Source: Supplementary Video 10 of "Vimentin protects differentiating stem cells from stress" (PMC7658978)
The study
The authors use mouse embryonic stem cells with and without vimentin, an intermediate filament protein, to test its role in differentiation and in handling protein-folding stress. Live imaging follows where vimentin and aggregated proteins go.

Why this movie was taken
It follows vimentin together with another cytoskeletal marker and the nucleus in live cells. Cells were lentivirally infected to express an anti-vimentin chromobody (RFP, red/orange), EB3-GFP (green; EB3 is a microtubule-associated protein) and H2B-iRFP (blue, chromatin). One panel, shown as a rendered confocal view with small axis arrows. The legend gives 10 min between frames; there is no printed clock and no scale value. The legend says only "cells"; they are probably differentiating mouse embryonic stem cells, but this is not stated. The legend names no stress treatment, although the main text cites this movie within a group about stress, so treatment is unsure.

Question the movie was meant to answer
Where is vimentin in the cell over time, relative to the nucleus and the EB3 signal, and how is it distributed if the cell divides?

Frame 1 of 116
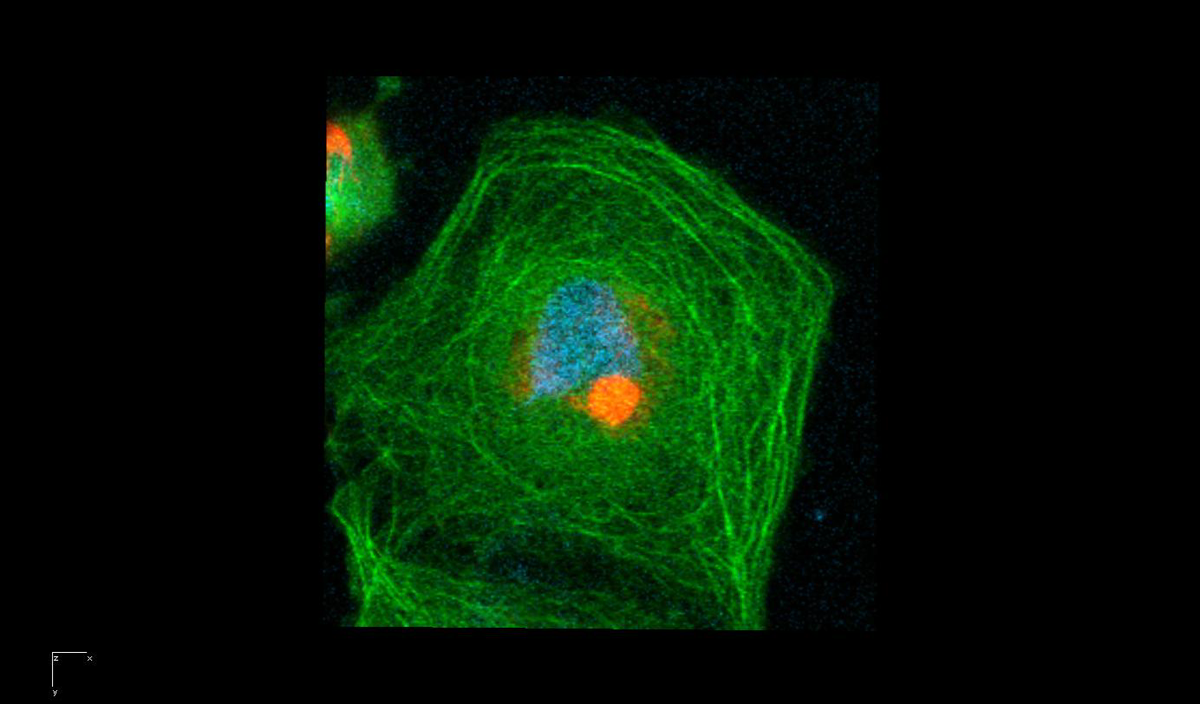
This large, flattened cell is in interphase and has gathered most of its detectable vimentin into one compact, rounded body pressed against the nucleus, with only a faint vimentin haze elsewhere around the nuclear rim. Vimentin normally assembles into a flexible filament network that is moved and spread along microtubules by motors. When misfolded proteins accumulate, other cell types carry them by dynein to the centrosome, where vimentin collapses into a cage around the resulting aggresome. The ball here fits such a juxtanuclear structure, but no aggregate or centrosome marker is present, and clumping of the chromobody itself could look similar.

H2B shows uncondensed chromatin in a single nucleus, whose outline is flattened or notched where it meets the vimentin body, suggesting that the body is stiff enough to deform it. EB3 normally rides growing microtubule plus ends as short comets. Here it lines long, continuous fibres that curve around the nucleus and bundle along the cell edge, probably because overexpressed EB3 coats the microtubule lattice. A smaller, more rounded neighbour also holds concentrated vimentin.

The movie can now test whether this body stays beside the nucleus and, if the cell divides, whether both daughters share it or one inherits it.

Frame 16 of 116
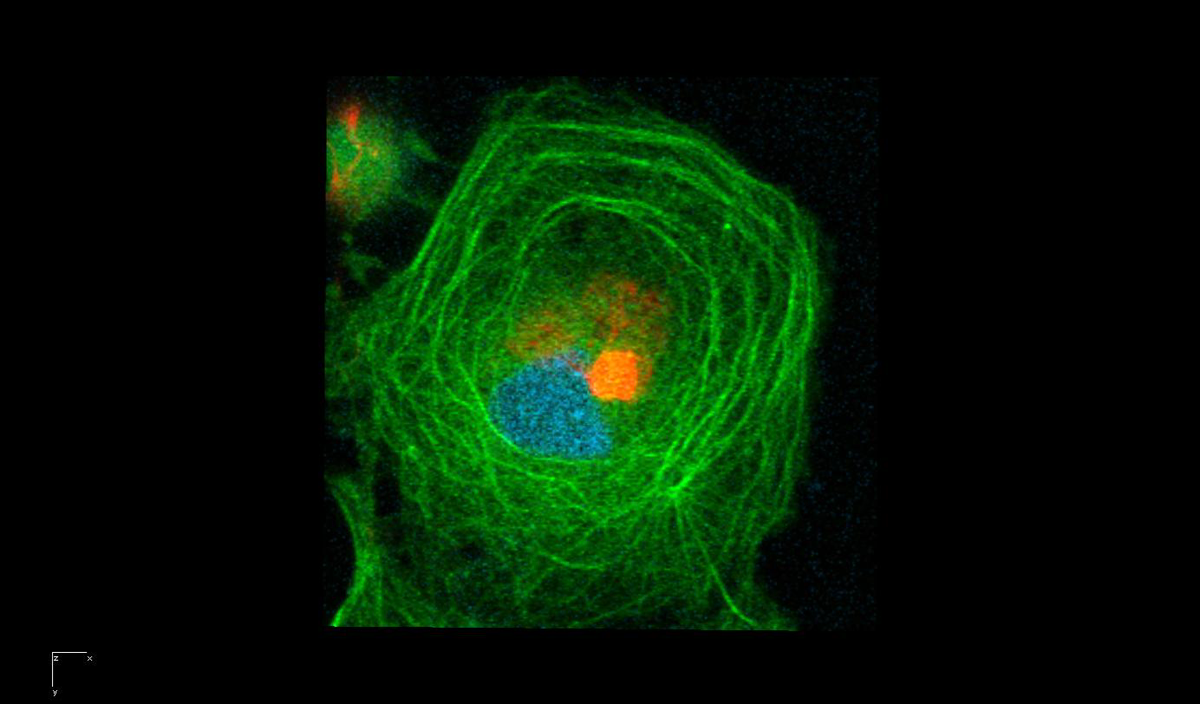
Over about 150 minutes the nucleus swings a quarter turn (about 90 degrees) around the vimentin body while the body stays nearly in place. About half of this swing comes in a faster phase 50 to 80 minutes in. The two stay in contact and the nuclear outline remains indented there, suggesting a physical link or tight packing. The diffuse vimentin also stays behind: it first overlaps part of the nucleus, then lies mostly beside it. Dynein or kinesin at the nuclear envelope could drive this movement, as in other cells, but motors are not labelled.

Meanwhile, the EB3-coated microtubules reorganise into concentric bundles encircling both structures. Fibres now also converge at a focus away from the vimentin body. If this is the centrosome rather than crossing bundles, it weakens the aggresome reading. In the rounded neighbour, the chromobody shows thin vimentin strands, so the probe can report filaments. The main cell remains in interphase.

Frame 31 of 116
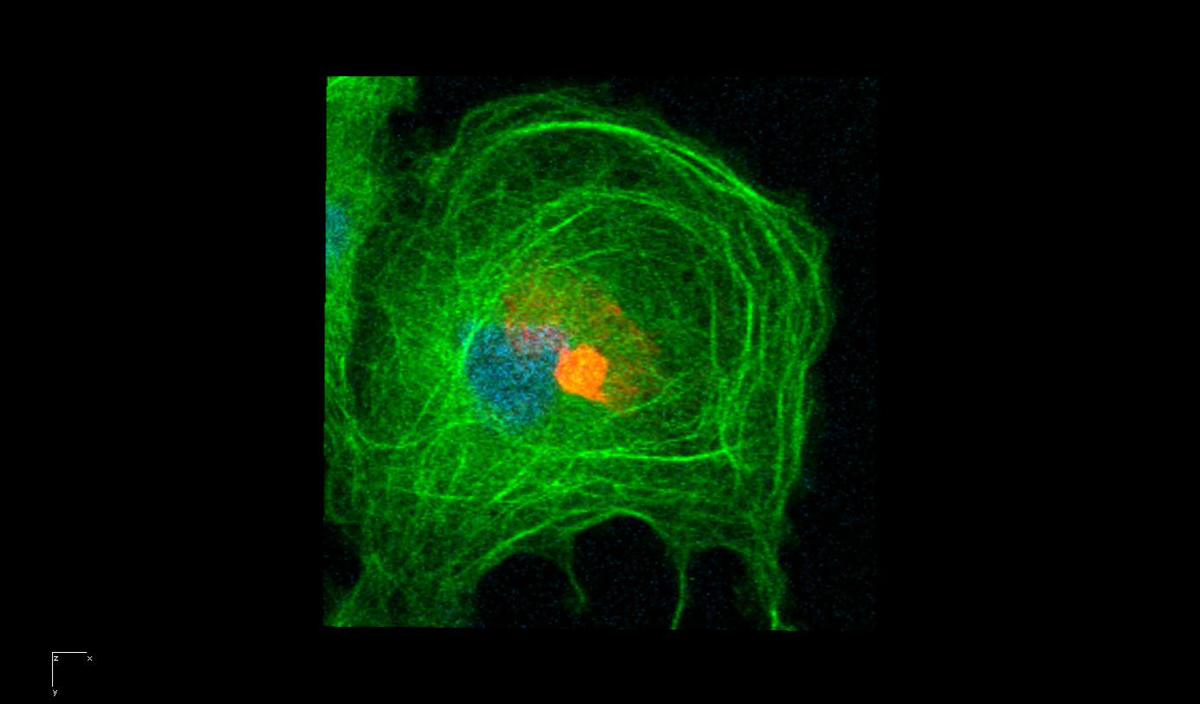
The nucleus swings back around the vimentin body, pivoting against it without letting go. It first shifts farther, by about 25 degrees over 40 minutes, then reverses through about 70 degrees between 40 and 130 minutes and slides back under the diffuse vimentin, moving fastest at 50 to 110 minutes. At the end it has begun to turn again. The body drifts only slightly and the nucleus stays indented against it, which strengthens the case for a link or tight packing. Reversals argue against steady one-way rotation and fit shifting forces. Microtubule bundles now run along the nucleus's far flank, so they may push or confine it, but this is not tested.

The earlier microtubule focus disappears within about 30 minutes as its bundles rearrange, so it was probably a crossing point rather than the centrosome, and it no longer counts against an aggresome.

The main cell's lower margin retracts into arcs between thin tethers, with microtubules bending along them, so the cell is changing its adhesions. A neighbour, now showing an H2B-labelled nucleus, spreads alongside it. The main cell remains in interphase.

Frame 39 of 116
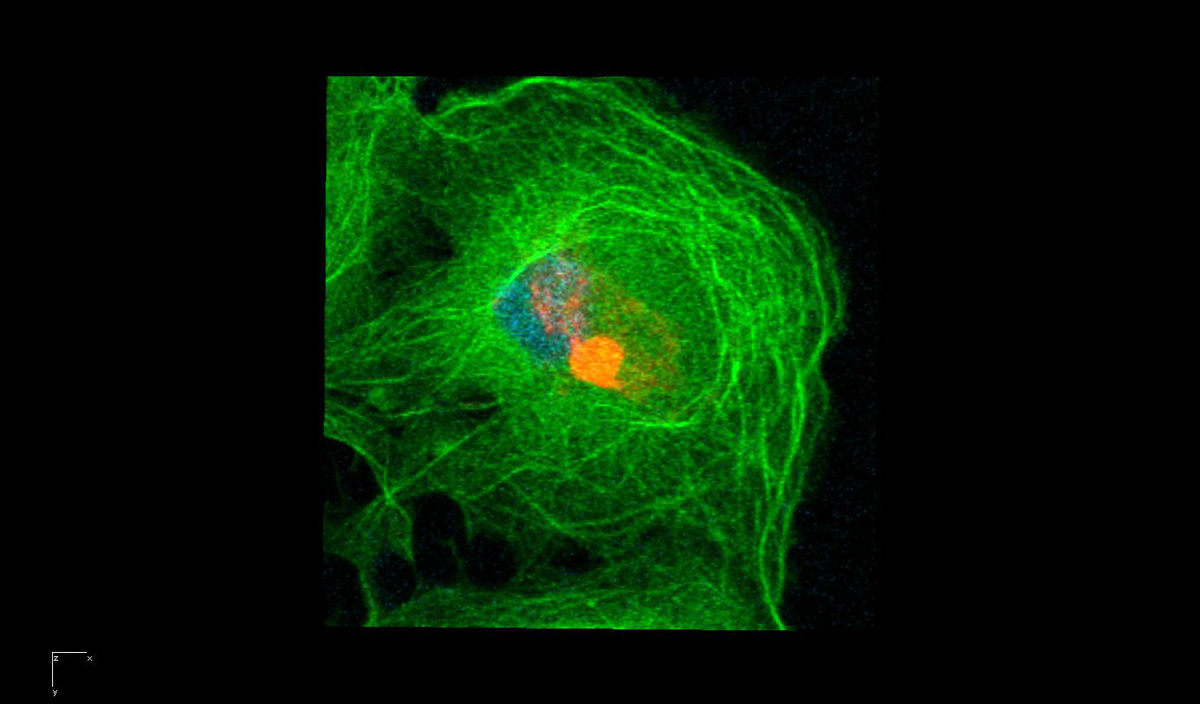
The nucleus is rocking back and forth against the vimentin body. It moves up under the diffuse vimentin within about 30 minutes, stays there for about 20, returns beside the body by 70 minutes, then swings under the haze again in one 10-minute step. The body and its haze drift only slightly, together, so this vimentin behaves as one coherent, slow-moving assembly while the nucleus slides past it. Repeated reversals favour a changing balance of forces, probably microtubule motors or cortical pulling. Ten-minute sampling may miss faster swings.

EB3-coated microtubules rearrange just as quickly. Thick bundles along the lower margin form and disperse, while straighter fibres fan toward the neighbour on the left and a tight arc persists around the vimentin region. No bundle consistently tracks the nucleus, so the earlier idea that flanking bundles push it gains no support.

A neighbour spreads in below, reducing the tethered gaps to small holes between the cells. The main cell remains in interphase.

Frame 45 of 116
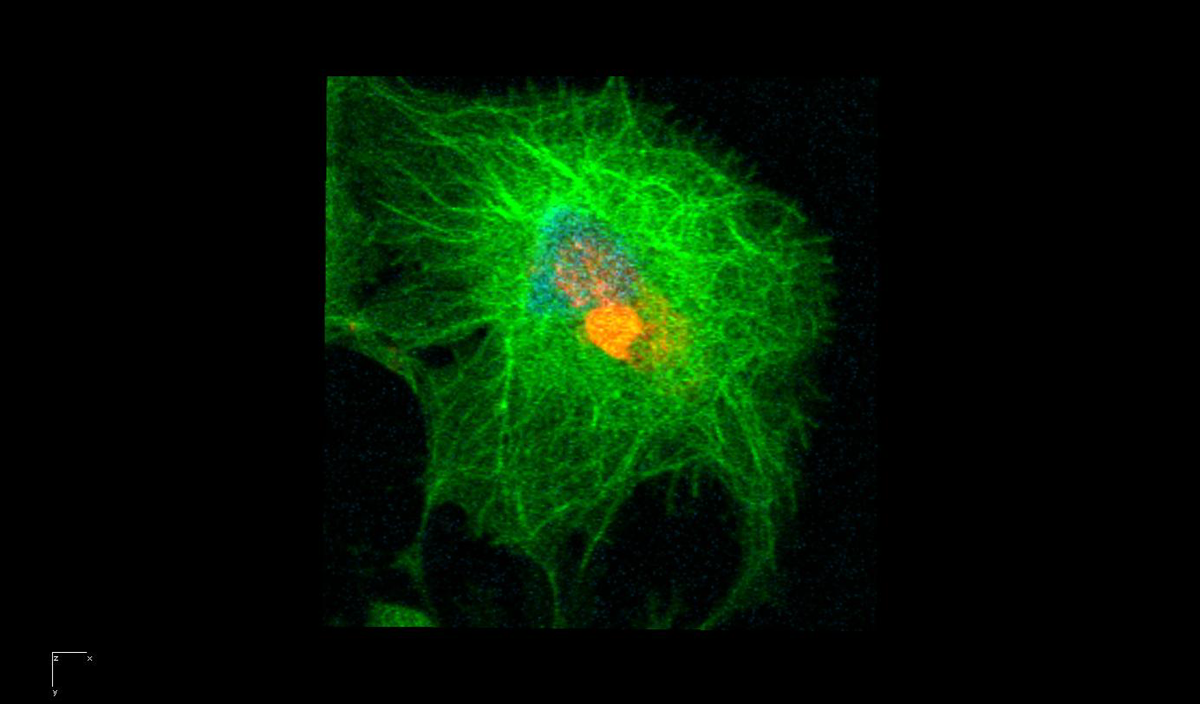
The main cell abruptly switches its microtubules from encircling its margin to radiating toward it. Curved bundles follow the free edge for 50 minutes, then largely give way within one 10-minute step to radial fibres and a spiky fringe. Loss of the bundling or actin flow that bends microtubules along the edge could explain this, as could altered adhesion. The spikes may be microtubules reaching into small protrusions, or retraction fibres. With only one time point, a focal shift may contribute.

The change follows loosening of contacts below. The lower neighbour withdraws, leaving wide gaps spanned by thin tethers, while the main cell spreads back over much of the gap that opened near the vimentin body.

The nucleus keeps rocking, swinging over the vimentin body by 30 minutes and back by 50. The body and haze stay together through the microtubule switch, so their cohesion does not depend on the encircling bundles. H2B remains uncondensed, so this is not visible entry into mitosis.

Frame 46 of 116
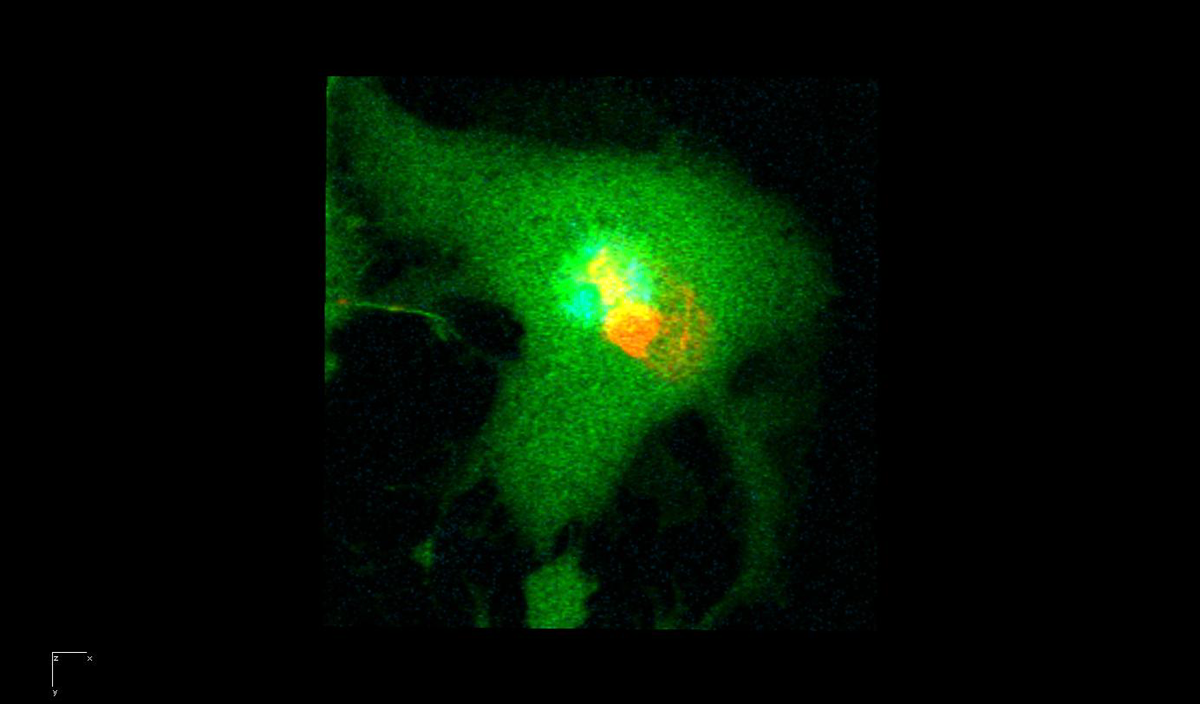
The main cell has probably entered mitosis. Within one 10-minute step it loses its whole interphase microtubule array: EB3 turns diffuse through the cytoplasm and concentrates around the chromatin, while H2B shifts from an even nuclear fill to separate, denser patches. In other cells, CDK1 drives this switch, making long microtubules unstable while a spindle assembles around condensing chromosomes. The EB3 concentration fits an early spindle, though its poles are not resolved; injury could also dissolve microtubules but would not readily explain this concentration.

The vimentin body stays compact beside the chromatin. Vimentin signal also extends between the H2B patches, overlapping EB3, and the haze on the far side now shows fine strands. Mitotic kinases have not visibly dispersed this vimentin.

The spiky fringe disappears and the lower margins draw in, suggesting early, incomplete rounding. The radial array in the previous frame, which I treated as unrelated to mitosis, may have been an early step toward it.

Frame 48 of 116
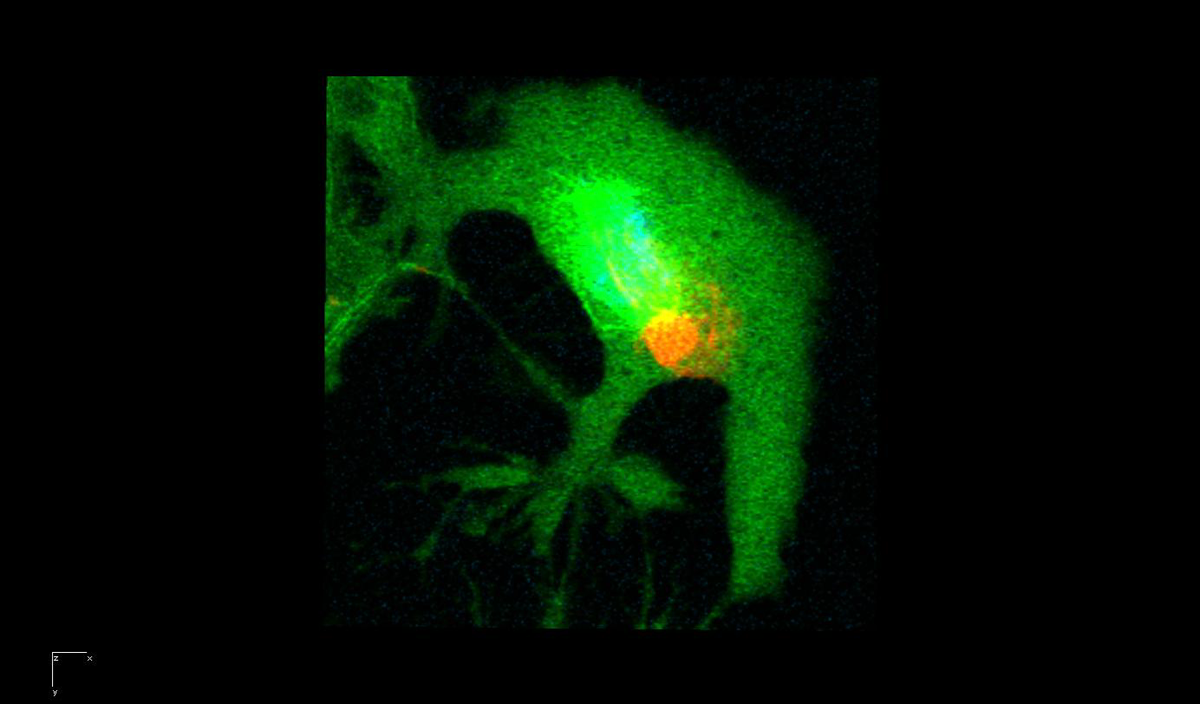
The main cell now builds an elongated, spindle-like microtubule array, which strengthens the mitosis reading and makes injury unlikely. EB3 goes from a compact patch around the chromatin to a long, dense assembly. Fine fibres fan from its far end, and a few run from near the vimentin body to the cell edge; these are probably astral microtubules. H2B stays in uneven patches along the assembly, with no clear metaphase plate or separated chromosome sets, so the exact stage and spindle axis remain uncertain.

The compact vimentin body stays at one end of the array. Vimentin between the chromatin patches first resolves into a loose mesh, then into curved strands running lengthwise with EB3, probably drawn out along spindle microtubules. If the spindle axis follows this length, one daughter would probably inherit the body.

Mostly in the last 10 minutes, the lower lobe collapses into a stalk with branching retraction fibres. The cell withdraws as in mitotic rounding, yet broad arms keep it attached.

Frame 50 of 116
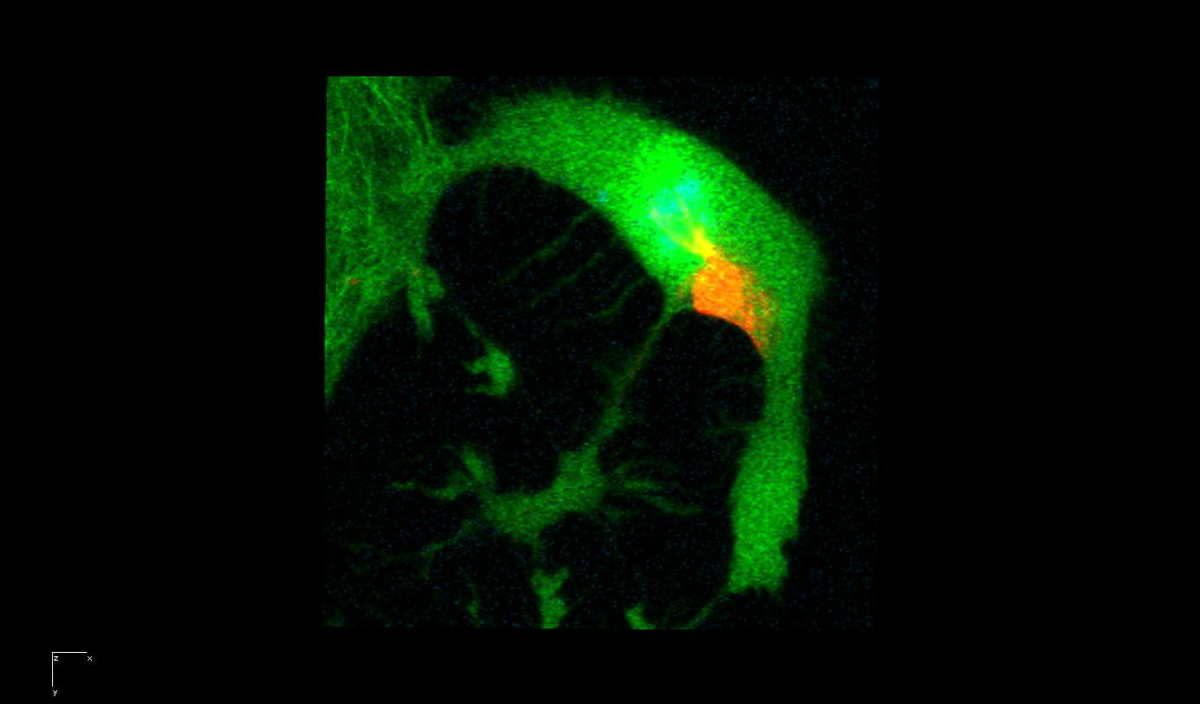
The main cell keeps pulling inward for mitosis, now carrying its spindle-like array and vimentin body together toward the outer edge. Its lower stalk thins to a thread and the tether to the left neighbour breaks, mostly in the last 10 minutes. Fine retraction fibres span the cleared space, so some adhesions persist, and two long arms leave the cell a crescent rather than a sphere.

The vimentin strands among the chromatin gather into a V that converges, with EB3, on the edge of the vimentin body. This is probably a spindle pole, with vimentin following microtubules toward it, though no pole marker confirms this. The body becomes more angular and the haze packs along the retracting margin, so this vimentin yields to crowding and is less rigid than I first suggested.

The array shortens, although tilting could contribute. H2B remains patchy, with one small spot apart from the main group, possibly an unaligned chromosome. Neither a clear metaphase plate nor anaphase is visible.

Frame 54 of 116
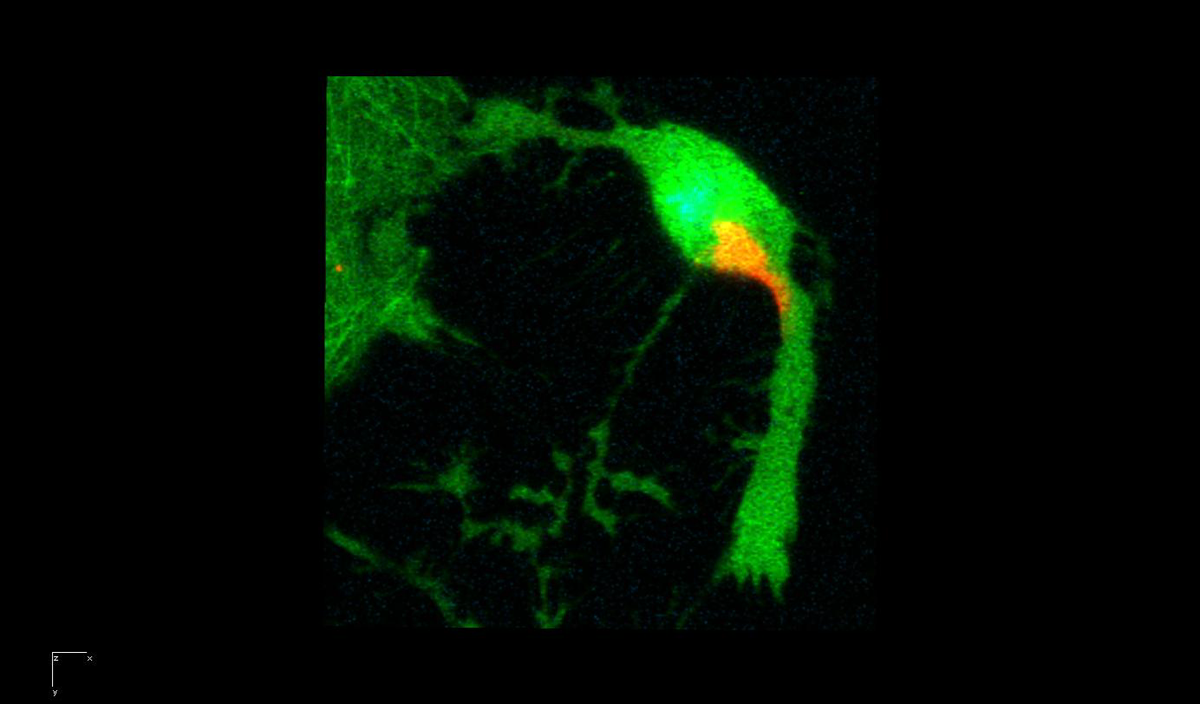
The main cell continues rounding for mitosis but still has not visibly separated its chromosomes, about 80 minutes after its interphase microtubules dissolved. H2B stays in a patchy cluster without a clear plate. This is probably a prolonged prometaphase; in other cells, unattached chromosomes hold back anaphase through the spindle checkpoint. Incomplete rounding, crowding by the vimentin body or imaging stress could contribute, but none is tested.

The arm toward the left neighbour thins sharply within 20 minutes, then becomes a ragged tether. Cytoplasm gathers into a compact body around the chromatin, probably through cortical actomyosin contraction, while the long lower arm stays attached.

The V-shaped vimentin strands largely vanish within 20 minutes, by retraction into the body, disassembly or leaving focus. The body persists at one side of the chromatin, and the former haze is squeezed into a dense tail entering the lower arm. A much fainter vimentin strand becomes visible along the arm toward the left neighbour, so a little vimentin now lies on the other side of the chromatin. EB3 becomes more even around the chromatin, so the spindle's poles and axis are now less certain, as is which daughter would inherit the body.

